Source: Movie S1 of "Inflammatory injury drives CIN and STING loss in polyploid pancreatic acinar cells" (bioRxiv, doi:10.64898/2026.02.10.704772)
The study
Many acinar cells of the mouse pancreas have two nuclei. The authors use pancreatitis in mice and 3D organoids grown from untransformed primary acinar cells to ask what becomes of these cells during regeneration.

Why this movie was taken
It follows one binucleated cell live in an acinar-derived organoid at day 4 of culture, with no drug treatment mentioned. The mice carry two reporters: H2B-mCherry (magenta) labels chromatin in all nuclei, and mG, a membrane-targeted GFP (cyan), labels plasma membranes. Left: H2B-mCherry alone, with the followed cell's nuclei painted blue by the authors (an annotation, not a signal). Right: both channels merged. The yellow box marks the followed cell in both panels. The caption calls the frames maximum intensity projections; the methods indicate confocal imaging with 2 µm z-steps. One frame every 10 min; the printed clock runs from 00:00 to 05:40 (h:min). The printed scale bar is 50 µm, although the caption says 30 µm.

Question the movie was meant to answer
What happens over time to the two nuclei of the marked cell, and to the cell itself?

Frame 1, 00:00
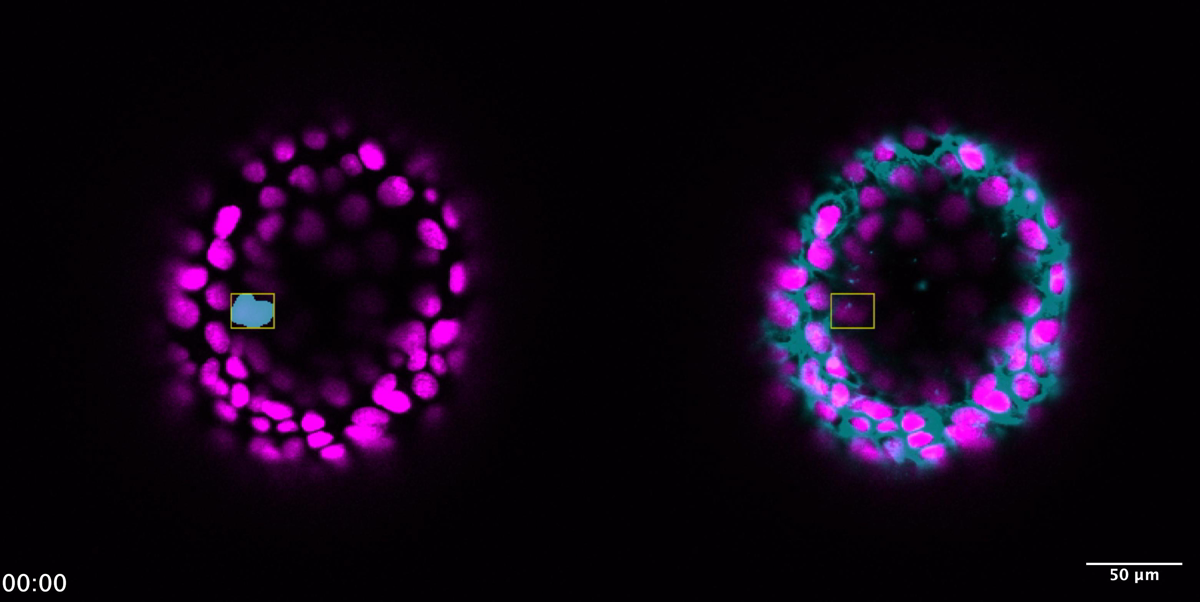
Acinar cells normally build and export digestive enzymes and rarely divide, and many carry two nuclei. After pancreatitis, or when grown in matrix, acinar cells are known to loosen this secretory identity, take on duct-like features and re-enter the cell cycle. Here their descendants form a hollow cyst: mG outlines a continuous epithelial wall, one to a few nuclei thick, around a dark, mostly cell-free space that is probably a fluid-filled lumen.

The experiment asks what a binucleated cell does in this growth-permissive state. It could stay binucleated, die, or enter mitosis. In mitosis, both chromosome sets could join one spindle and yield two mononucleated daughters with doubled genomes, a multipolar spindle could scatter them, or failed cytokinesis could leave the daughter genomes in one cell.

For now the marked cell appears to be in interphase. Its H2B-mCherry is faint and diffuse, with no condensed chromosomes, and the authors' paint has a lobed outline that fits two nuclei lying close together. I cannot separate them in the merged panel, and mG shows only specks there rather than a cell border, probably because this part of the curved wall lies away from the best-focused plane. Binucleation therefore rests on the authors' tracking at this point.

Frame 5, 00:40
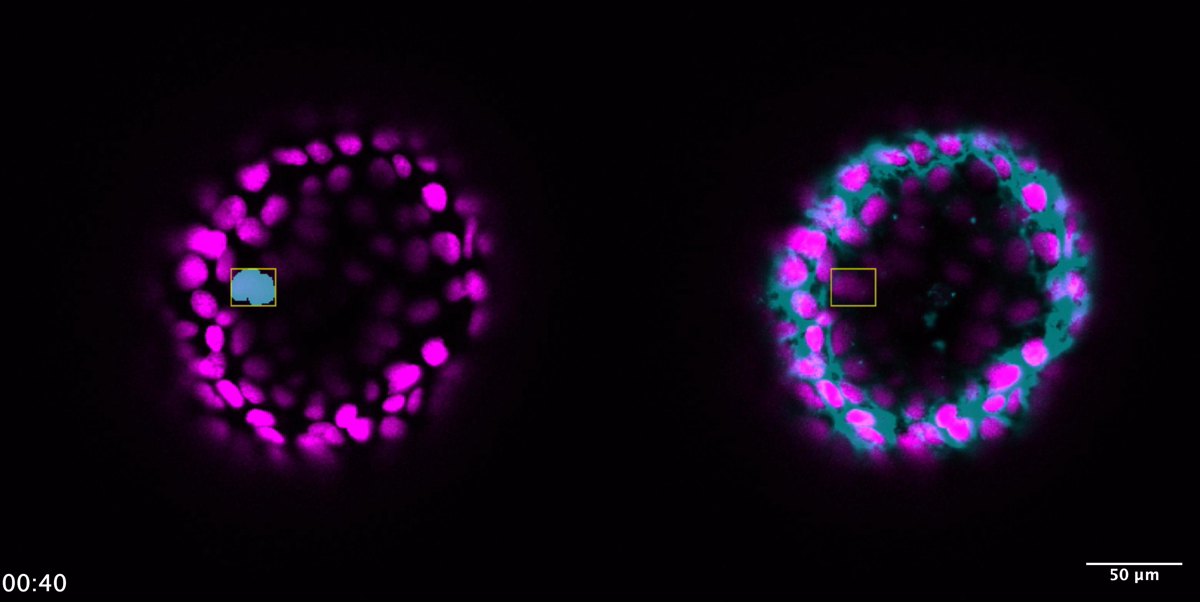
The epithelium is turning as a unit, and the marked cell is carried along without entering mitosis. Over the first 20 minutes nuclei all around the wall advance in the same rotational sense, by about 7–8 µm per 10 minutes, while largely keeping their neighbours. The marked cell travels about 11 µm along its side, then stalls by 00:40, when its own flank has almost stopped while the opposite flank and the nuclei over the lumen keep moving. The rotation axis is therefore probably tilting. In mammary organoids such rotation comes from collective cell migration (PMC10903482), probably the case here too, although passive turning of the organoid in its gel could look similar.

The marked cell's H2B-mCherry stays faint and diffuse in the merged panel, with no condensed chromosomes. The paint outline loses and regains its notches between frames, so this is not evidence that the nuclei fuse or separate.

Two other cells appear to divide. At the edge of the lumen, chromatin narrows to a plate-like bar at 00:10, becomes two parallel bars at 00:20, and these move apart by 00:30, as in metaphase and anaphase. A fainter nucleus on the curved cap over the lumen probably does the same: a bar by 00:20, then two masses roughly 20 µm apart at 00:40. The organoid is thus actively proliferating, though these cells' original nuclear number is unknown.

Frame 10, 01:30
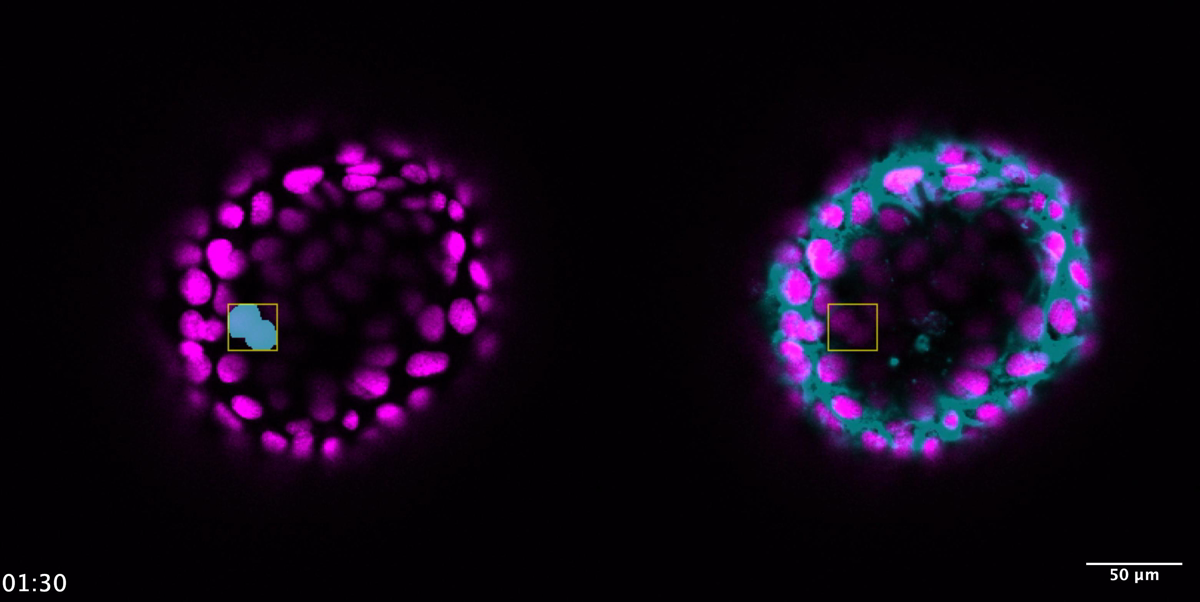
The marked cell stays in interphase but reverses its path: after stalling at 00:40 it is carried about 20 µm back along the wall in 50 minutes, past its starting point. Its H2B-mCherry remains faint and diffuse, with no condensing chromosomes. The two-lobed tracking outline now lies obliquely, and by 01:30 the merged panel itself shows two dim, adjoining lobes at the same slant. The nuclei therefore probably travel as a pair and turn together, which is the first direct hint of binucleation.

The reversal belongs to the whole cyst. Instead of circling the wall, nuclei on both flanks and over the lumen now move the same way at about 5 µm per 10 minutes, faint ones sharpen at the leading end, and others appear at the opposite end. The rotation axis has probably tilted, so that the cyst rolls and moves cells through the focal plane. Brightening alone therefore need not mean chromatin condensation.

Elsewhere, another cell divides: its chromatin forms paired, joined masses at 00:50 and two small, separate nuclei by 01:00, and at 01:10 each sits in its own mG-bounded cytoplasm, so cytokinesis looks successful. Two parallel bars at 01:30 may be another anaphase, or simply flattened neighbouring nuclei. Proliferation thus continues around the marked cell, which shows no sign of mitosis yet.

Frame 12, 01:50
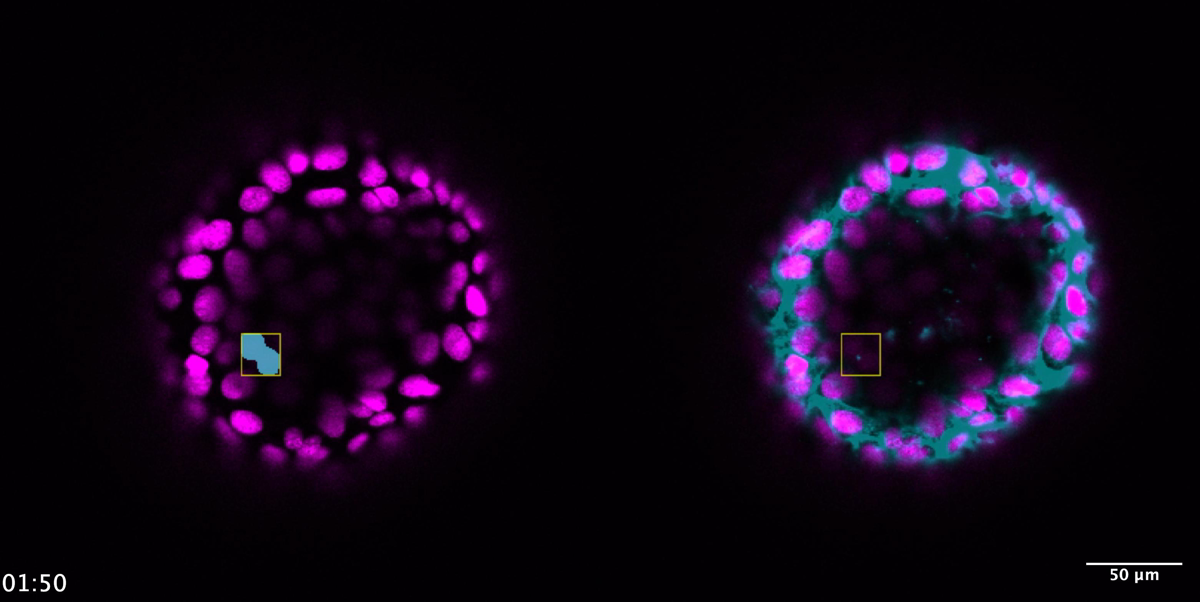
The marked cell remains in interphase with no sign of mitotic entry, while the rolling epithelium carries it faster, about 15 µm in 20 minutes. Its H2B-mCherry stays dim, without condensed chromosomes in the merged panel. The cell keeps an almost constant distance, about 17–19 µm, from the wall's in-focus rim, and moves the same way as the other dim nuclei over the lumen. It is therefore probably riding on the curved cap above or below the lumen, rather than leaving the epithelium. A cell extruded into the lumen could project similarly, but nothing here shows that.

The tracking outline keeps its two lobes and slant, and by 01:50 the merged panel shows two dim H2B-mCherry lobes with a slightly darker gap between them. This fits two nuclei staying paired, probably within one shared cytoplasm. The outline's smaller area is not good evidence that the nuclei shrink, since defocus and segmentation would both trim it.

The possible anaphase I flagged at 01:30 now looks unlikely: its two bars stay in contact and become adjacent rounded nuclei instead of separating. They are probably neighbouring or paired interphase nuclei, and I see no other clear division in this interval.

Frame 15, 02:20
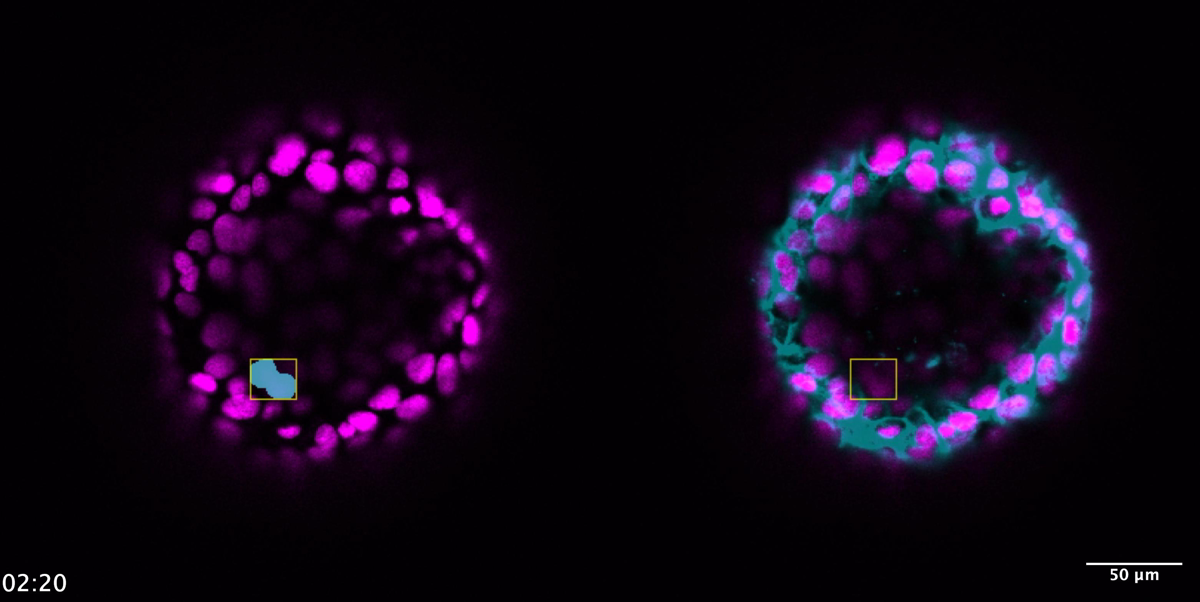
The marked cell still shows no mitotic entry while other cells in the same wall divide. Its H2B-mCherry remains diffuse, and the slight brightening in the merged panel fits nuclei nearing focus as the cyst carries them another 14 µm or so. The tracking outline ends two-lobed and more tilted, again consistent with a pair turning together.

On the opposite side of the lumen, two touching nuclei give way to clumped chromatin at 02:00, parallel chromosome sets at 02:10 and a compact, rounded mass with a smaller one farther off at 02:20, probably separating daughters. If both nuclei belonged to one cell, their chromosomes may have joined one spindle, but mG does not show a shared border before division, and two neighbours could look alike.

Nearer the marked cell, paired chromatin bars at 02:10 within a rounded mG outline, then two small masses farther apart, suggest another anaphase. Proximity therefore does not synchronise division here.

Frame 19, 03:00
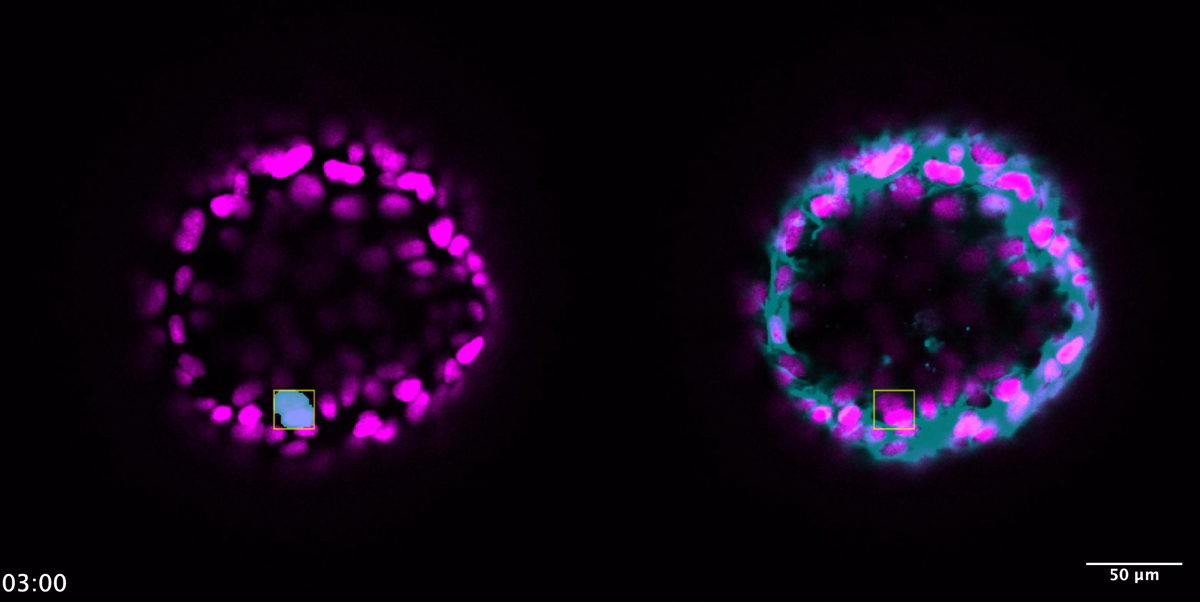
The marked cell is still in interphase, and its two nuclei are now clearly separable. As the rolling epithelium brings it into the in-focus wall, the merged panel shows a brighter, rounded H2B-mCherry nucleus nearest the wall and a dimmer one touching it on the lumen side. Both have smooth, uncondensed chromatin. This strengthens the earlier hint of binucleation. mG runs along the wall-side edge of the pair but shows no line between the nuclei, as expected of a shared cytoplasm, although mG is weak at the pair's depth. Their unequal brightness probably reflects depth rather than different chromatin states, and the more compact tracking outline fits the nuclei overlapping in projection, not fusing.

The cell travels about 19 µm, mostly in the first 20 minutes, then slows near the rim, as expected when a curved wall turns its motion into depth. This supports the cap interpretation over extrusion into the lumen.

Across the lumen, the presumed daughter nuclei swell and smooth into neighbouring ovals, consistent with chromatin decondensing after mitosis. Whether cytokinesis separated them remains unresolved.

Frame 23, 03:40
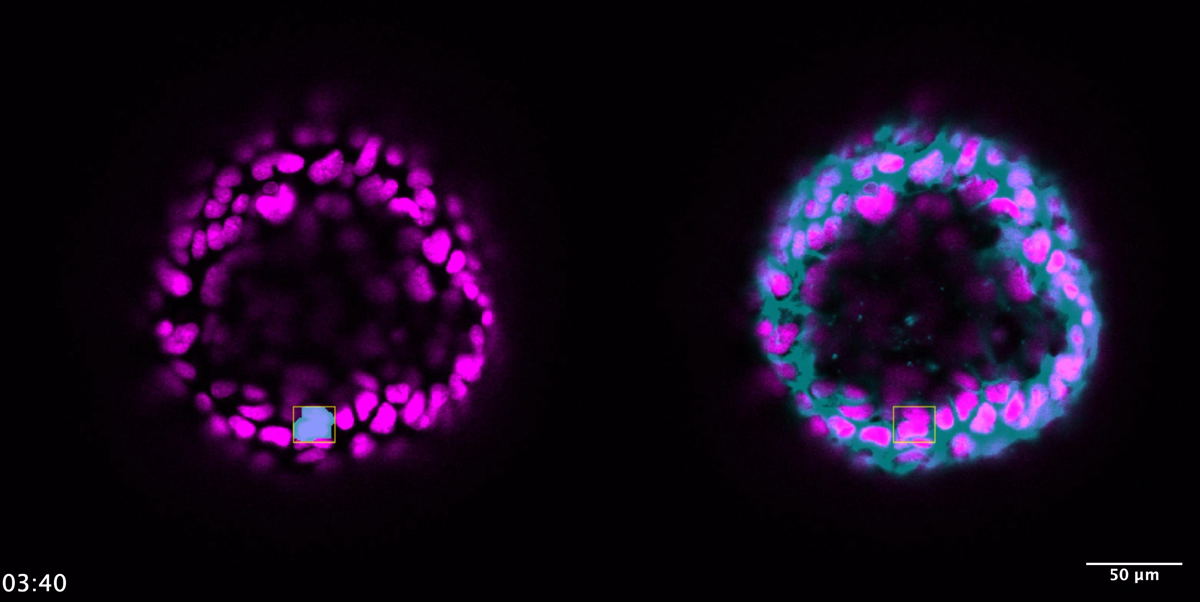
The marked cell remains in interphase, and its nuclei stay paired as the rolling epithelium brings them further into the in-focus wall. The cell travels about 13 µm, mostly in the first 20 minutes, then slows at the rim. In the merged panel, the lumen-side nucleus brightens until it nearly matches its wall-side partner. This supports my earlier reading that depth, rather than a difference in chromatin state, made them unequal. Both look smooth and remain in contact, with no condensed chromosomes and no evidence of fusion. mG now borders the pair on the wall side and toward its neighbours but still shows no line between the two nuclei, so one shared cytoplasm is likely, though the lumen-facing membrane is not clearly seen.

Opposite, nuclei move inward and dim while others sharpen outside them, so the apparently thicker wall is probably an obliquely viewed epithelium rather than new cell layers. There, a large, bright nucleus curves around a faint round body. This could be an engulfed dying cell or vacuole indenting the nucleus, or overlapping neighbours. I see no unambiguous division in this interval.

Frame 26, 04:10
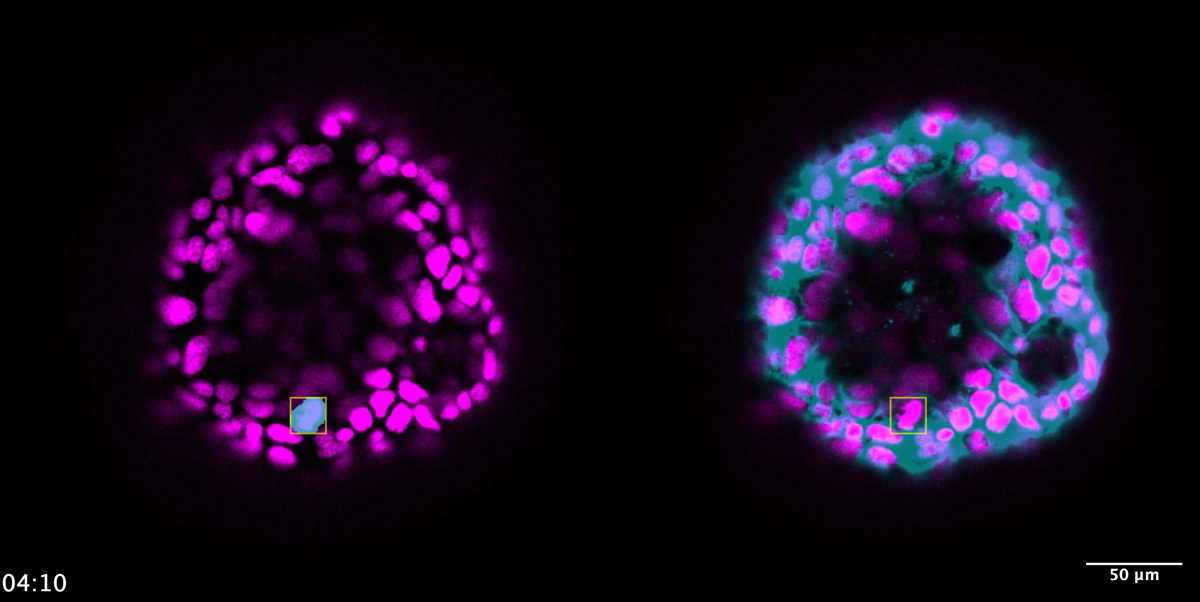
The marked cell now enters mitosis, with its two chromosome sets gathering into one mass. At 03:50 its paired H2B-mCherry nuclei still look largely smooth. By 04:00 the chromatin is granular, the boundary between the nuclei is hard to find, and an mG line caps the lumen side of the combined chromatin, so both sets appear to lie within one cell outline. At 04:10 a single compact, bright, oblique bar occupies the cell with a darker margin around it and a small lobe of chromatin still projecting from one face. This sequence fits condensation, nuclear envelope breakdown and prometaphase, or a metaphase plate still gathering its last chromosomes, within about 20 minutes. One spindle has probably captured chromosomes from both nuclei, although I see neither spindle nor envelope. One nucleus leaving focus could also leave a single mass, but would not readily explain the granularity. The cell shifts only about 5 µm, and the cyst's rolling has slowed to a few micrometres per 10 minutes, so the change is not simply travel along the wall.

Opposite, the large indented nucleus resolves into a small bright nucleus overlapping a dimmer one, weakening my engulfment idea. Beside the lumen, a cavity bounded by a thin mG-positive septum becomes clearer, either enlarging or rolling into focus.

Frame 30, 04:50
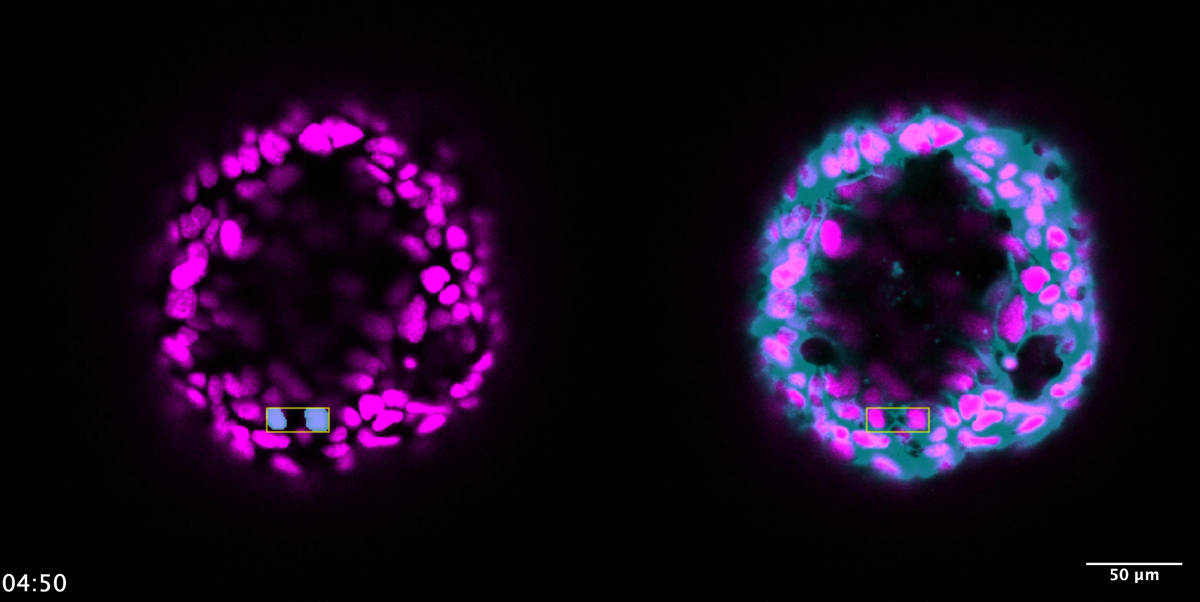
The marked cell completes chromosome segregation, sending its merged chromatin into two groups instead of rebuilding its original pair of nuclei in place. Its H2B-mCherry mass is a tight bar by 04:20 and stands squarely across the wall at 04:30, like a metaphase plate seen edge-on. Around it mG outlines one rounded cell about 25 µm wide, so a single mitotic cell holds all the visible chromatin. By 04:40 two masses lie about 20 µm apart, and they barely separate further by 04:50, as expected after rapid anaphase. The single plate and two-way split strongly favour one bipolar spindle having gathered both nuclei's chromosomes, and weaken the idea that one nucleus simply left focus. I see no third mass or lagging chromatin.

The split runs along the wall, so both daughters probably stay in the epithelium. Each should inherit a mixed, doubled genome, although ploidy is not measured here. A broad zone of mG fills the space between the masses at 04:40 and narrows to an hourglass-shaped waist at 04:50. This fits a cleavage furrow closing between them, although abscission cannot be seen.

Across the lumen, a clumpy chromatin rosette at 04:30 suggests another cell in prometaphase.

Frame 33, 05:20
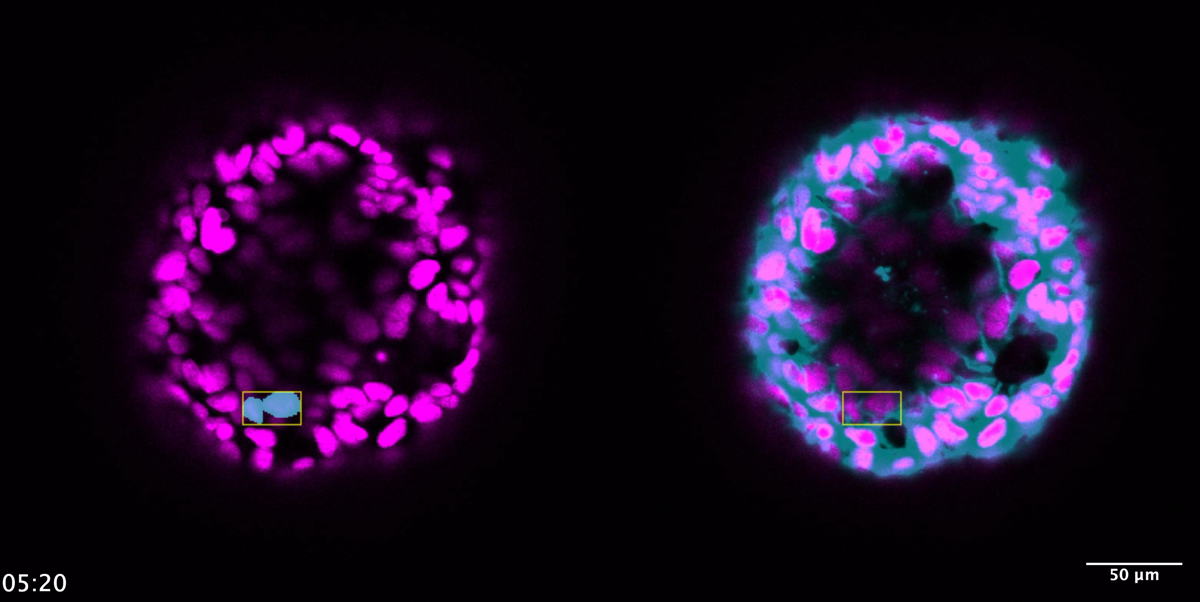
The marked cell's two daughter chromatin sets leave mitosis and form two new interphase nuclei, now with membrane between them. Their compact anaphase masses become rounder by 05:00, then broader and softer by 05:20, as expected when chromatin decondenses and nuclear envelopes reform. H2B-mCherry also dims, but the rolling cyst carries the pair about 16 µm, mainly back along the wall the way the cell had come and about 7 µm lumenward onto its curved cap, so depth probably contributes. Likewise, the unequal tracking outlines do not show that one daughter received more DNA.

From 05:00 to 05:20 a thin mG line lies between the nuclei, each of which sits in its own mG-poor compartment. No such line separated the two nuclei before mitosis. Cytokinesis has therefore probably partitioned the cell into two mononucleated daughters, although this cannot show whether a thin intercellular bridge has been cut.

The nuclei draw steadily closer, from about 20 to 15 µm between centres, until their outlines touch. Daughters often do this after division as the spindle disassembles and the cells flatten and spread, and tilt would shorten the gap further. With mG between them, the approach does not indicate a regressed furrow or nuclear fusion.

